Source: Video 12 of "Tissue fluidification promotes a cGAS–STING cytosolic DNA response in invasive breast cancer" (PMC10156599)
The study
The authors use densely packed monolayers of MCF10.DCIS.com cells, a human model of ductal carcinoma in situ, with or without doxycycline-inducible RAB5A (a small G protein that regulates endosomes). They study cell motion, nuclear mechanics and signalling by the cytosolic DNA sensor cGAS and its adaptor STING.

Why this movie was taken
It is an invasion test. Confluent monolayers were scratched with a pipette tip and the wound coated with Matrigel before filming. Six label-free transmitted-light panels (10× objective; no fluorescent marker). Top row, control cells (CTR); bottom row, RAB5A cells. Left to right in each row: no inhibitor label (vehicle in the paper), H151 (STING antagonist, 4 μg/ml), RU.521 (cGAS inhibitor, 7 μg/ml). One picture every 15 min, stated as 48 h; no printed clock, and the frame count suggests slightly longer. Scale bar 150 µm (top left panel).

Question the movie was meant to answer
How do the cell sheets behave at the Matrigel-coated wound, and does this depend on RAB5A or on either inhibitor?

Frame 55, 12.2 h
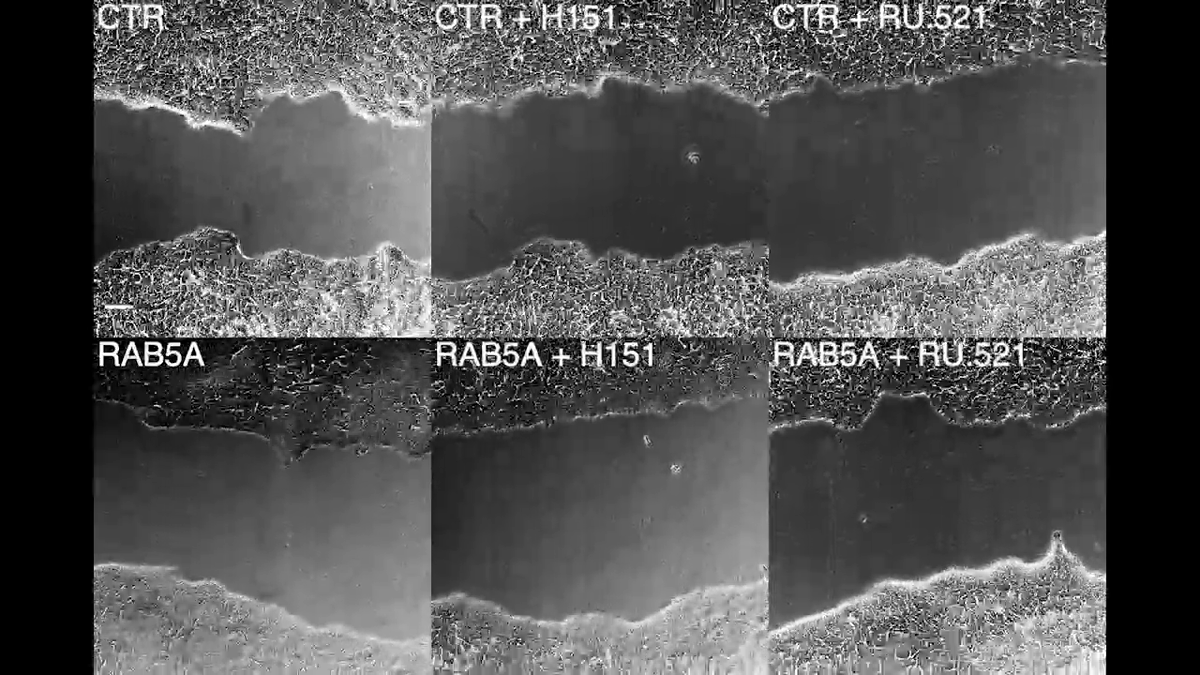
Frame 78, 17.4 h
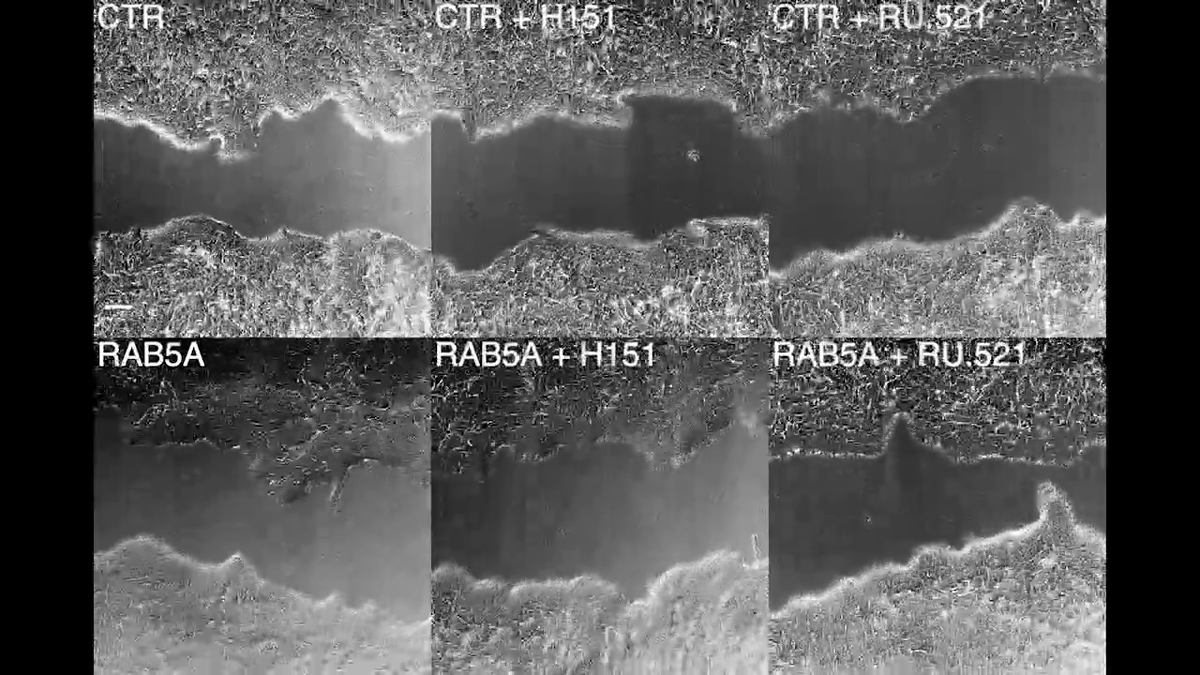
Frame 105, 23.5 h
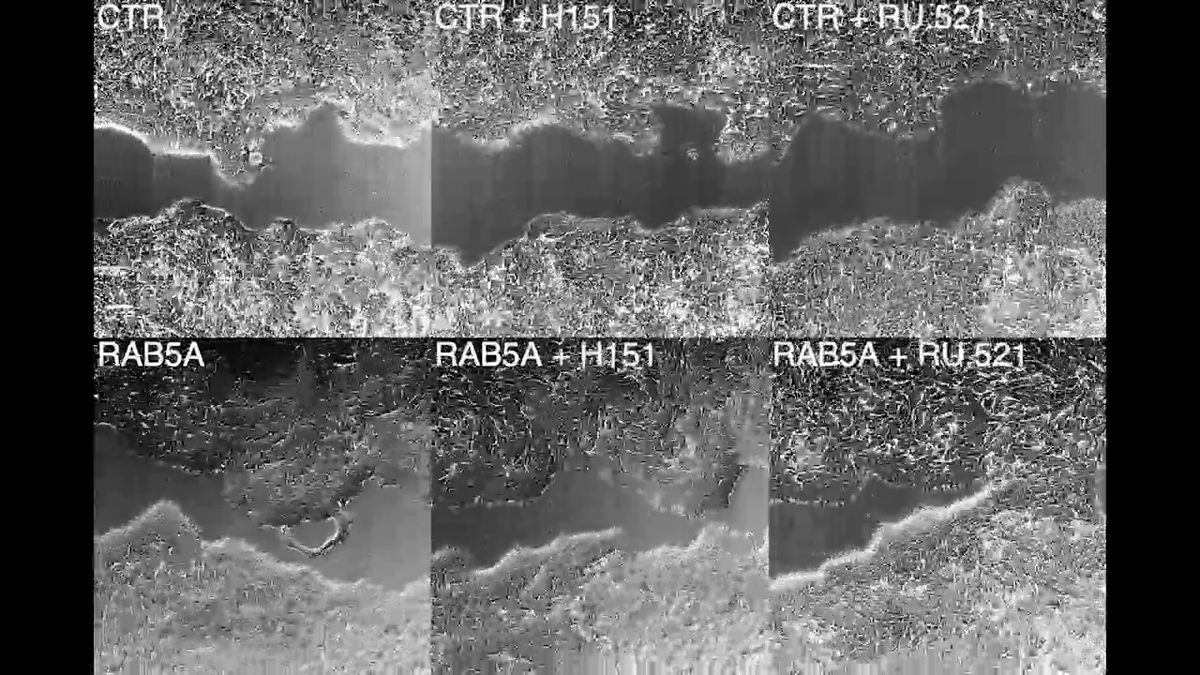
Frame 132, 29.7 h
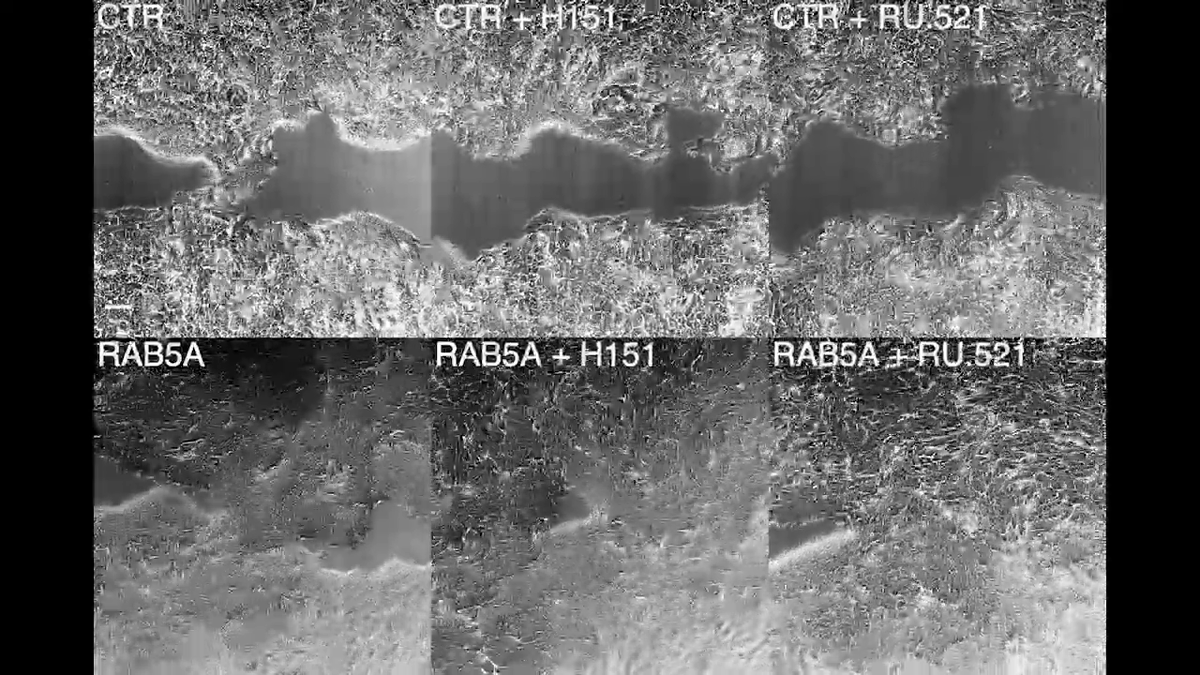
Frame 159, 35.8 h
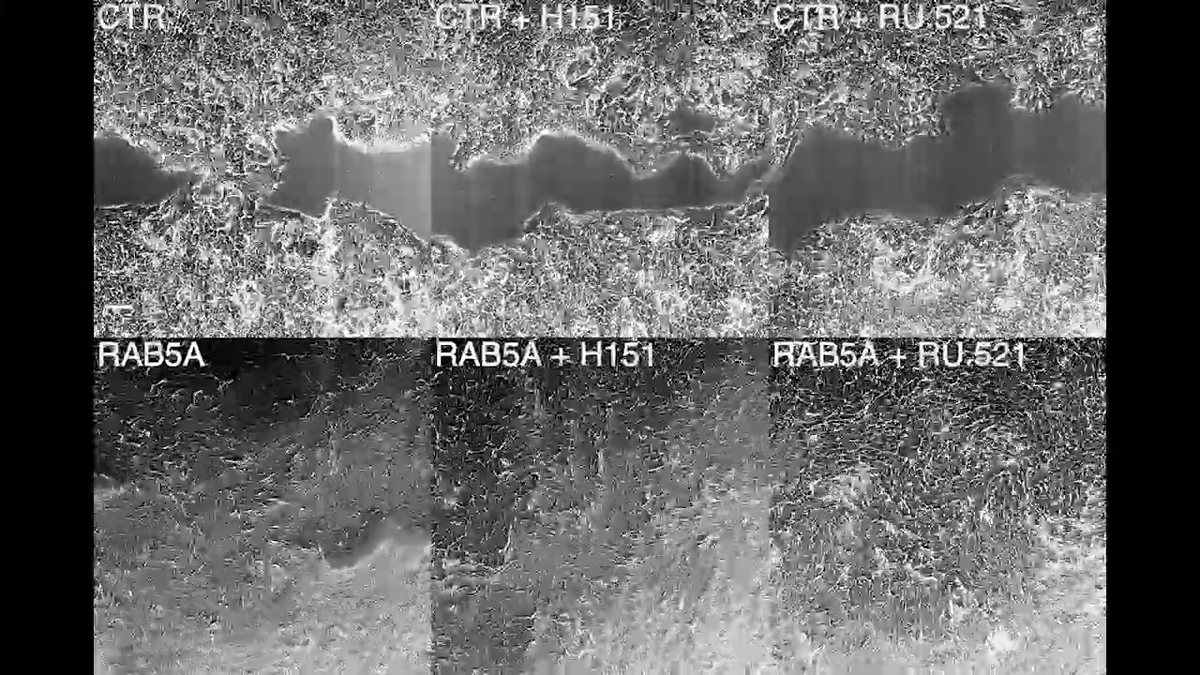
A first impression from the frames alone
RAB5A acts on persistence: the groups part only after about 12 h, when controls slow and RAB5A fronts do not. Seen: all sheets start together and narrow at overlapping rates until about 12 h. Control gaps then slow to a creep and never close within 48 h, while RAB5A gaps keep or gain speed and close. A simple gain in crawling speed should show from the start. Inference: RAB5A may delay re-jamming or exhaustion of follower supply, or matrix resistance may build up and be overcome only by RAB5A cells, for example through faster integrin turnover. The background does not predict a late onset.

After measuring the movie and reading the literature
RAB5A keeps sheets moving after controls stall
Under Matrigel, breast tumour cell sheets with and without extra RAB5A close a scratch at overlapping speeds for about 11 hours; then all three control sheets almost stop advancing while all three RAB5A sheets keep or gain speed and close, whereas without Matrigel the RAB5A sheets are faster from the first frames.

What is missing comes first. No test here tells a sheet that jams on its own from a gel that stops a cohesive sheet. Near and far cells slow together in 3 of 3 controls, which either cause predicts. Induction timing and cell density are unknown, and there is one field per condition.

What is seen is firm. Scratched MCF10.DCIS.com sheets under Matrigel behave in two acts. After removing duplicated frames the movie holds 177 pictures, 44 h. From 2 to 11 h controls close at 34-47 µm/h and RAB5A sheets at 35-49. From 11.0 to 23.25 h, 3 of 3 RAB5A panels outrun 3 of 3 controls; at 12-20 h the rates are 57-76 against 33-38. Controls then creep, leaving 108-459 µm open; RAB5A gaps shut at 23-29 h. Thresholds and meeting fronts do not explain it. One RAB5A panel (RU.521) does lead all controls in 0-6 h.

Behind the front, control cells lose directed motion, from about 11-26 µm/h at 10-12 h to 1-3 by 22 h, beside open space. Fresh key frames exclude codec freezing as the reason. Their texture still changes over 6 h, so they are not frozen.

The interpretation holds only in part. In the wound without Matrigel, 3 of 3 RAB5A panels advance at 98-150 µm/h in the first three hours against at most 26 in controls. RAB5A is thus not only a persistence factor; late onset belongs to this Matrigel experiment. Controls there speed up just when Matrigel controls slow, which speaks for the gel. Unwounded, gel-free controls fade by 22-26 h at 2 of 2 densities while RAB5A moves on, and Extended Data Fig. 2g plots the same, which speaks for delayed jamming. Against that, 1 of 3 RAB5A panels in Video 11 quietens like controls after closure, and HaCaT RAB5A speed falls before control speed. I put delayed jamming at 0.45, matrix resistance at 0.3, induction timing at 0.2.

One consequence: Extended Data Fig. 9i reports the second of two fitted slopes as 'maximal velocity'. Here that fit catches the control stall and the RAB5A fast phase, six-fold apart, while best 4 h rates differ 1.3-fold. The fit depends on window and my units differ ten-fold, so this stays an inference.

The nearest other paper, on RAB5A spheroid wetting (PMC12442610), finds early gains and poor spreading on laminin-rich matrix. Left as new is the two-act course at a Matrigel wound. Decisive tests: pre-induced against fresh RAB5A under gel, gel removal at 20 h, and curves for all 15 fields.

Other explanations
1. Matrix resistance that grows, or that only RAB5A cells overcome: 0.3. For: controls fail to close only under Matrigel, 3 of 3, and Matrigel-free controls accelerate at the same hours; stopping of cells far back is compatible, since the sheet moves as a plug. MMP13 rises in RAB5A. Against: Video 1 controls fade without gel; H151 and RU.521 reduce MMP13 but leave closure unchanged. Untested: integrins, proteases, gel thickness.

2. Doxycycline timing: 0.2. If RAB5A was induced late in this experiment, early equality follows. Wound Methods give no time; the streaming assay uses 16 h before. Fig. ED2g RAB5A also builds over 12-18 h. Against: Video 11 RAB5A is fast at once, and timing does not explain the control stall.

3. Initial density or supply of followers as sole cause: 0.03. Starting widths overlap; density not measurable.

4. Artefact: 0.02 for closure curves. Thresholds, open columns and clock checked. Codec freezing was a real worry for motion behind the front; fresh key frames still show 0-0.5 px shifts in controls.

H151 and RU.521 panels count as repeats only because the paper finds both inert for closure.

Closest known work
PMC10156599 (source, opened): nearest for the data. Same: RAB5A closes faster under Matrigel; bulk vrms time course in unwounded sheets (Fig. ED2g). Different: wound reduced to one speed per field.

PMC12442610 (opened), nearest other paper: inducible RAB5A in MCF10.DCIS spheroids wetting coated glass. Same: RAB5A gain, later slowing, integrins alpha2, alpha5 and beta1 up. Different: separation is early (outward motion peaks 2-6 h), and both genotypes spread poorly on laminin-rich EHS matrix, with late RAB5A spreading. A lead for why Matrigel hides the early gain.

PMC13663687 (opened): raised endocytosis sustains motion and delays jamming in crowded monolayers; no RAB5A wound, no Matrigel.

PMC8044243 (abstract only): EFA6B stop signal for collective invasion of these cells in collagen.

The group's 2017 and 2019 Nature Materials papers (cited) were not returned by search, so prior report there is not excluded.

Left as new: at a Matrigel-covered wound, overlapping rates for 11 h followed by a control stall beside an open gap, and the contrast with Video 11.

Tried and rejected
Rejected as causes of the late separation: meeting fronts and starting width; threshold; one of the two fronts alone; supplied clock (onset moves from about 12 to 11 h).

Inconclusive: near-versus-far timing of the control stall; key-frame texture correlation over 6.25 h, at chance floor in all panels, so it cannot tell arrest from slow rearrangement.

Unusable: CTR panel of Video 11 mis-segments after about 13 h, so closure is read by eye (frames 80-90) and its two-line fit dropped; 0-3 h rates of two RAB5A panels; early dense RAB5A speeds in Video 1 (match fraction 0.1). Cell density and division cannot be counted at 5.6 µm per pixel.

Withdrawn from my first draft: that cells far back stopping with the front argues against matrix resistance (a check shows both slow together, which either cause predicts).

